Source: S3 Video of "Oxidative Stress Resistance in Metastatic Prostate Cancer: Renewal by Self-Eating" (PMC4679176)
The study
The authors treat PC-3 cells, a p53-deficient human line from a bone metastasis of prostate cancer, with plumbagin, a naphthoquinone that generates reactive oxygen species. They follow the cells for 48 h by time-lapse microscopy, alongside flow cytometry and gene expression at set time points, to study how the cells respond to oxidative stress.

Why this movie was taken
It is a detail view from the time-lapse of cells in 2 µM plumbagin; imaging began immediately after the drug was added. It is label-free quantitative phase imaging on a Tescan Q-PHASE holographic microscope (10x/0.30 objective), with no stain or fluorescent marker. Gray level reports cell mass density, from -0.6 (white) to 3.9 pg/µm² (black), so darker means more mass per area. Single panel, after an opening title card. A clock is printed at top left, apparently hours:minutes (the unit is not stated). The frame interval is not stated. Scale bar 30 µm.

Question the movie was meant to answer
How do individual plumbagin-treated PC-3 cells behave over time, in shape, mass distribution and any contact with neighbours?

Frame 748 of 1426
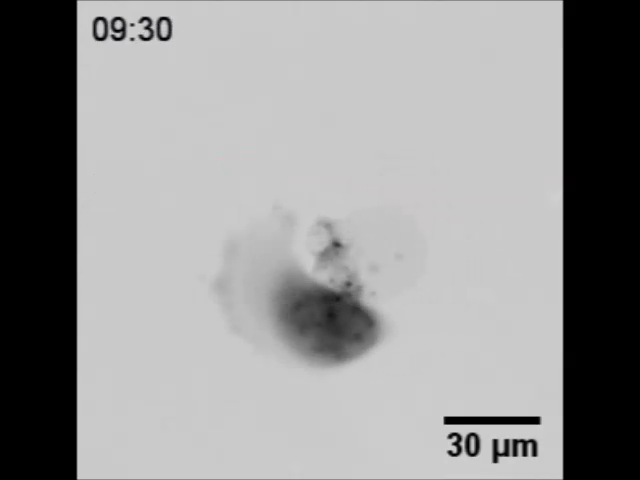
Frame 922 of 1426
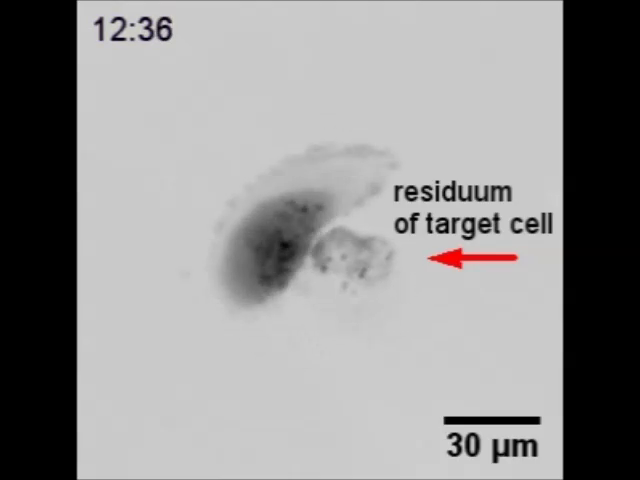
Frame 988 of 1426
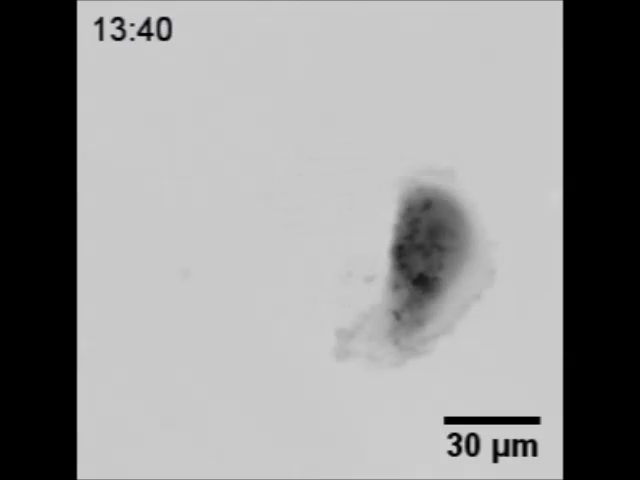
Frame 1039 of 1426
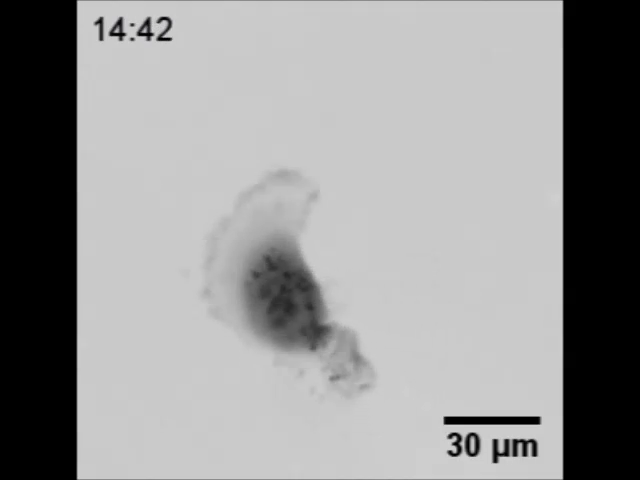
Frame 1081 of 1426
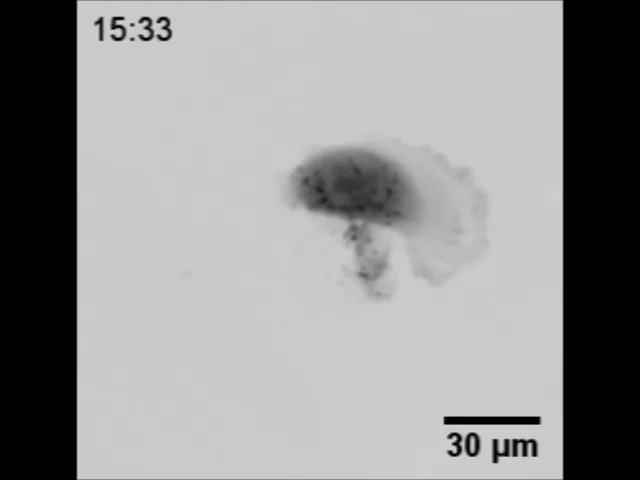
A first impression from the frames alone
The host's front rotates with an almost constant period of about 2.5 h for four to five turns. Seen: the same lamella orientation returns at nearly equal intervals. It leads in one direction at 10:01, 12:36, 15:07, 17:31 and roughly again at 19:58, and in another at 09:12, 14:16 and 19:12 (two turns each). Intervals per turn are about 2.4 to 2.6 h, always with the same handedness. Within each turn, however, the body pauses and surges, and the host covers or tows the remnant. The notes report circling but not this regularity. Inference: the turning rate of the front may be set by something steadier than body translocation, such as a lateral actin wave or a chiral actin/microtubule bias, with rear release only making the body catch up in pulses. One cell and orientations judged by eye limit the claim.

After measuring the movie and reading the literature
Cancer cell retraces one small circle repeatedly
One drug-treated prostate cancer cell, around the time its attached neighbour swelled and died, crawled 4.7 clockwise laps of one nearly fixed circle about 21 µm in radius at roughly 2.5 h per lap; the circle is centred on ground the pair had already covered, but what steers the cell is untested.

The first reader saw one host cell's front return to the same direction about every 2.5 h. That is right. I segmented the host in each kept frame and placed it on the printed clock. From 7.2 to 19.2 h this one cell completes 4.7 clockwise laps, each taking 136-156 min, with no backward rotation of the body. Two cleaner lamella measures give 140-160 min; a first measure, contaminated by debris, gave one 180 min turn. Near 19.5-20 h circling breaks down and the cell rocks between two fronts.

The proposed cause, a front that turns more steadily than the body, is not supported: angular velocity varies by 23-27% for the front and 22% for the body. The body surges twice per lap at fixed places, but the path is slightly elliptical and a plain ellipse explains much of that.

What is seen beyond the reader's note is place. The laps retrace one circle, radius 21.5 µm, whose centre moves by no more than about 3 µm. It lies about 1 µm from the centroid of all ground the cells covered before circling, and on average only about 11% of the host sits outside that ground. One reading is that the cell runs persistently inside substrate it and its partner had conditioned.

That reading is untested, and some measurements go against it. Turning rate hardly follows how far the cell reaches past the old edge (r at most 0.23). The centre match is 1.7% likely by chance against one footprint window, but 3-5% within 2 µm and 8-11% within 5 µm against the full one; other windows miss by 2-11 µm, and all were chosen after seeing the orbit. No matrix or actin was imaged. An intrinsic turning bias is nearly as likely, and may combine with a footprint. A pre-existing sticky patch cannot be excluded. The towed remnant is a poor pivot, moving from inside the orbit to outside while the centre stays.

No second case appears in four other movies: in two scored, the best of 73 tracks reaches 1.1 loose turns, against 3.3 here, but many of those objects are short-tracked, immobile or dying.

The source paper's passages and Figs 1, 3, 4 and 6 do not report or plot the circling. The nearest paper opened is PMC8257581, where MDCK cells on lines oscillate inside their visited area. What remains new is a single two-dimensional, one-handed example. The deciding test is isolated cells on conditioned against clean substrate.

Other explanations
1. Intrinsic turning bias: asymmetric fan, lateral actin wave or chiral cytoskeleton (about 35%). For: one handedness throughout, steady turning, weak edge response. Against: it does not itself predict a centre on the old footprint or so little drift over nearly five laps. Bias plus footprint is possible. The first reader's narrower form, a front steadier than the body, was not supported.

2. Towed remnant or ghost as pivot (about 12%). For: circling starts around the time the target's oncosis becomes visible (7-8.5 h) and the remnant stays attached. Against, by eye: the remnant is inside the orbit at 9:19-12:49 but outside or behind at 14:06-15:10 and 18:04, while the centre stays.

3. Pre-existing adhesive heterogeneity (about 10%). Same predictions as a self-made footprint; not separable here.

4. Internal about 74 min surge oscillator (about 2%). Peak intervals 48-88 min, and ellipse geometry explains much of the surging.

5. Artefact (about 1%). Steady clock mapping, background marks that stay put in the sampled frames, round cells in S5 with width/height 1.0.

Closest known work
Nearest opened: PMC8257581 (keyword passages), d'Alessandro 2021. MDCK and Caco2 cells leave long-lived footprints; on lines, MDCK cells oscillate regularly inside the visited area and extend it by overshoot, not caused only by an internal clock. Same: regular movement inside a visited area that grows slowly. Different: their period and amplitude grow with time, while here the period is near constant; here the path is a 2D circle of one handedness, in a plumbagin-treated PC-3 cell towing a corpse. Left as new: this one 2D circular example, with mechanism untested.

PMC4824460 (keyword passages): cell pairs on printed islands rotate persistently. Different: two live cells, imposed boundary.

PMC4029798 (keyword passages): Rac1-driven lamellipodia in PC-3; no circling found in the passages read.

Abstract openings only: PMC12582641 and PMC6050267 (keratocyte stress-fibre rolling), PMC10942803 (myoblast chirality on rings), PMC3206032 (ventral actin waves), PMC9943890 (colony rotation).

Recalled, not found in searches: 2D footprint-migration models and circling keratocytes; leads only.

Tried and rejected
Front steadier than body: not supported by any of three lamella measures. First lamella mask contaminated by the remnant; two stricter masks added. Heading resampled from the wrapped series failed in a check and is ignored; a check's direct heading fit gives 148 min. Heading-winding in S1/S5 counted jitter of near-stationary cells; replaced by a circle-fit score with S3 as positive control. Place-locked slowing as independent evidence for the footprint: withdrawn, since ellipse geometry explains much of it. Edge-steering test: weak, not supportive. Remnant as fixed pivot: unlikely, by its changing position.

